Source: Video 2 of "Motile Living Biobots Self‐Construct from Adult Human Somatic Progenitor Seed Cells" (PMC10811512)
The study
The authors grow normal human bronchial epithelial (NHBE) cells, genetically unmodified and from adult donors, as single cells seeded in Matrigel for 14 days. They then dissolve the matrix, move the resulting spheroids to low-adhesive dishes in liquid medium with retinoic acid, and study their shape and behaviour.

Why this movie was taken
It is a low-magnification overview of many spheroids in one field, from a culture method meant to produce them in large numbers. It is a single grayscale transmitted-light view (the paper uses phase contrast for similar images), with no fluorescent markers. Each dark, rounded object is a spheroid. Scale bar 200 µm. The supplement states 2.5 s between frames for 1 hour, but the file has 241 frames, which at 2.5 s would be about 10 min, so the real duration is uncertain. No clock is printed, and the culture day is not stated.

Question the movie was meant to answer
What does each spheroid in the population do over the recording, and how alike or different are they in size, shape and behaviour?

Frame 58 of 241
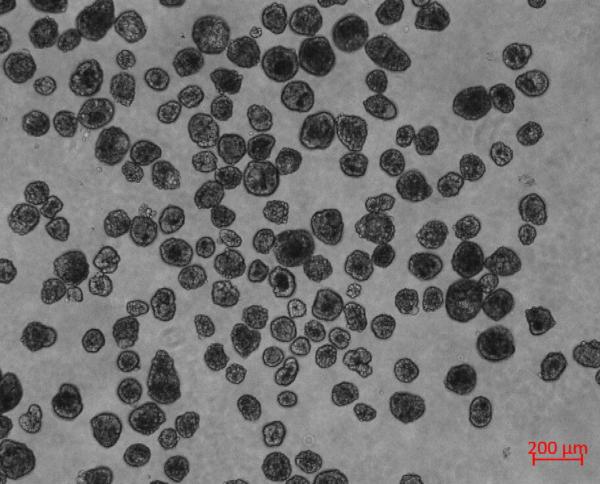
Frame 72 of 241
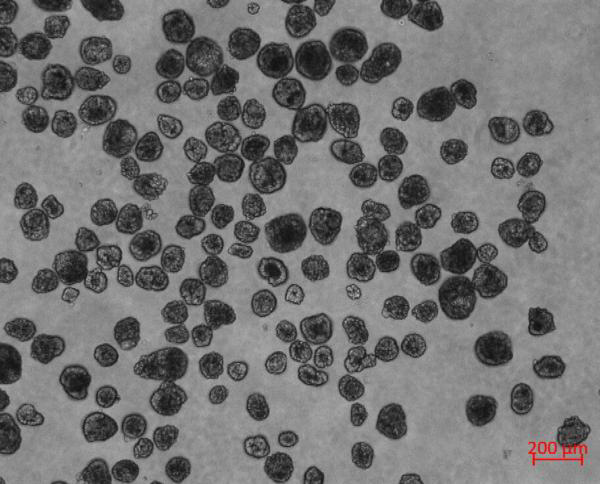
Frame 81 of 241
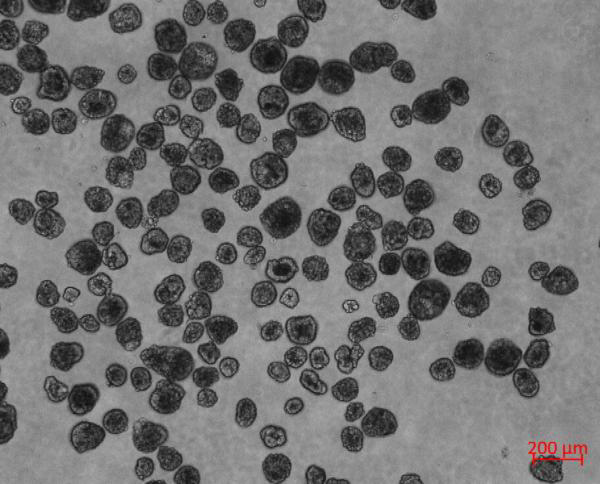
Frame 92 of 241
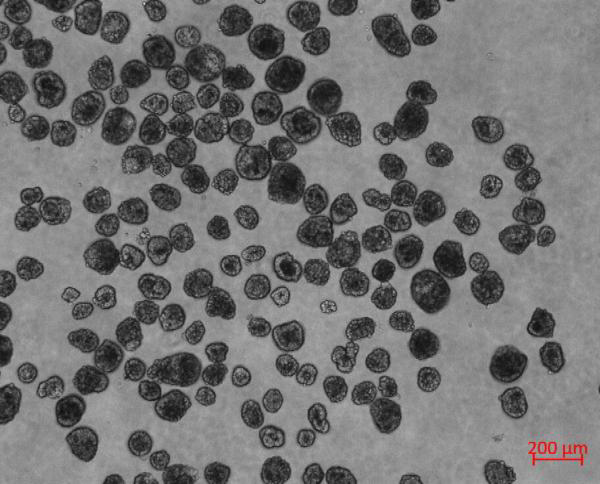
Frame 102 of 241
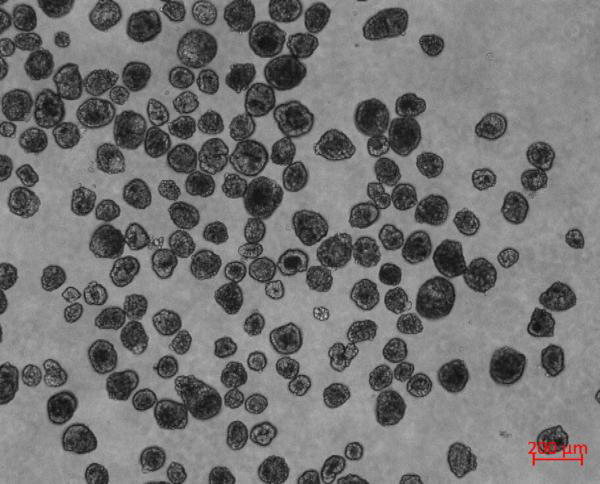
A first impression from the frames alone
Apparent handedness reverses during a spell bounded by rolling, so chirality may belong to the body. Seen: this spheroid turns clockwise for most of the movie. Its one clear counterclockwise spell, about frames 71-88, begins and ends as its outline shortens or changes, as if it shows another side. Its small partner spins counterclockwise beside it, so a shared swirl does not explain the difference. Inference: an axis fixed in the epithelium that is flipped top to bottom would reverse the sense seen from above without any change in ciliary beat. Each airway spheroid could then carry a lasting rotational asymmetry that a two-dimensional view scrambles. I do not know that this has been described for these bodies.

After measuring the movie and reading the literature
Crowded airway spheroids: spin reversals usually accompany rolling
In one crowded dish of human airway spheroids, spells of turning that showed the same side of a body had opposite directions in 6 of 104 comparisons, against 43 of 84 when the side differed, but the body that prompted the idea spun both ways on the same side and collisions could not be ruled out as the cause.

Three limits come first. The link below could not be tested without contact, no body gave a strict return to an earlier view after another, and the other measured movie did not support it.

The observation itself is real, in one body. A pear-shaped spheroid turns clockwise for most of the movie and counterclockwise at about frames 71-87 (+232 degrees cumulative). During that spell it shows a constricted outline with a stuck bead inside the silhouette; later, and in 39-67, it shows a smooth outline, dark cross-band and bead on the rim. Views change at 67-68 and 88-91, close to both ends.

One axis turned upside down does not explain it. The constricted view was already present before frame 39, and at 29-38 the body turned clockwise (-94 degrees) in that same view: direct match 0.955, mirror 0.859, bead on the same side. Bead positions suggest a roll of 50-70 degrees. It touched a neighbour in 11 of 14 counterclockwise steps and all 9 steps at 29-38, so contact is the likelier cause of this spell.

Across the crowded movie, clockwise- and counterclockwise-dominated bodies coexist, 42 to 30. Comparing turning spells within bodies, opposite senses occurred in 6 of 104 same-view pairs and 43 of 84 different-view pairs; 6 of 28 v 43 of 66 in tracks with both senses; 4 of 52 v 17 of 32 with clean tracking. A circular-shift test supports the link. But an earlier census showed none (20 of 42 v 23 of 53), different views give about the half expected if any disturbance resets spin, and no contact-poor pair changed view.

In sparse Video 3, 19 tracks kept one sense and 5 showed both; low-similarity frame pairs were opposite in 0 of 822 and high-similarity in 53 of 1651, the wrong way for the idea, though lighting, debris and fast turning weaken that test.

My reading is that resting side influences spin in this crowd (about 45%), with contact alone nearly as likely (about 40%). Cilia and mechanism are untested. The paper links circular movement to polarized cilia and says bots did not tend to roll; Figures 1, 2, 4 and 5 and the passages checked give no turning sense. Isolated, labelled spheroids rolled and returned to the same side would decide it.

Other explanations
1) First reader's model, one body-fixed axis turned top to bottom. For: sense and view changed near the same time at both ends of the spell; two of three strong mirror pairs were opposite, both from this body. Against: the same view spun CW at 29-38 and CCW at 71-87, near the reader's own refutation; roll about 50-70 deg; all 26 better-mirror pairs were only 46% opposite. Under 10% for this body, about 10% as a rule. 2) Contact or crowding both rolls bodies and resets spin, with no lasting asymmetry. For: contact in 11/14 CCW steps; no contact-poor different-view pair in the movie; 51% opposite after a view change; isolated bodies rarely reverse. Against: 3 nearly free CCW steps; agreement of sense with view at gaps of 80-250 frames. About 40% for the population pattern, about 65% for this body's spell. 3) Tracking artefact. For: low similarity can mean a swap. Against: clean-track subset keeps the contrast, 4/52 v 17/32; the named body was followed by eye with a bead. About 5-10%. 4) Shared swirl: rejected, 42 CW-dominated and 30 CCW-dominated bodies coexist.

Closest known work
Nearest opened: PMC10811512 (passages and four figures). Same bodies; it ties circular movement to polarized cilia and asymmetry. Left as new: the sense of spin, its reversal, and the view comparison in a crowded field, plus rolls where Methods report little rolling. PMC12376695 (opened, keyword search, no match for clockwise, chiral, rotat, handed, roll): Anthrobot life cycle. PMC8187229 (abstract only): simulated multiciliated spheres whose spin and helical path depend on the metachronal wave; same principle, no dish or rolling. PMC6561940 (abstract only): patch asymmetry sets helical paths of colloids; not living. Five title-and-abstract searches returned no report of spin reversal tied to the exposed side of airway spheroids.

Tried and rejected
Results against my reading: the first census of reversals found view change in 20 of 42 reversals and 23 of 53 same-sense pairs, no difference; the spell-pair comparison came after it and is exploratory. Strict return test: 0 cases. Mirror test: 26 pairs, 46% opposite. Video 3: low-similarity pairs 0/822 opposite, high-similarity 53/1651; only 2 tracks could enter the shift test, mean -0.004, p=0.65. In a check, 19 tracks turned in one sense only, 5 in both, 5 had no clear turning; several turn 70-90 deg per kept frame near the search limit, so their sense may be aliased. By eye track 9 kept its view while scoring both senses (slowly), and track 6 looked different over time, or was poorly aligned, while scoring CW throughout; low scores there also come from debris and lighting. Contact-free subset: no different-view pairs. Within-track permutation p=0.0006 ignores time order. Fisher p=6e-13 ignores shared tracks and is not used. Video 3 runs that gave no result: checks. Synthetic-rotation control in a check was cut off and not seen; sign was checked only against the images.

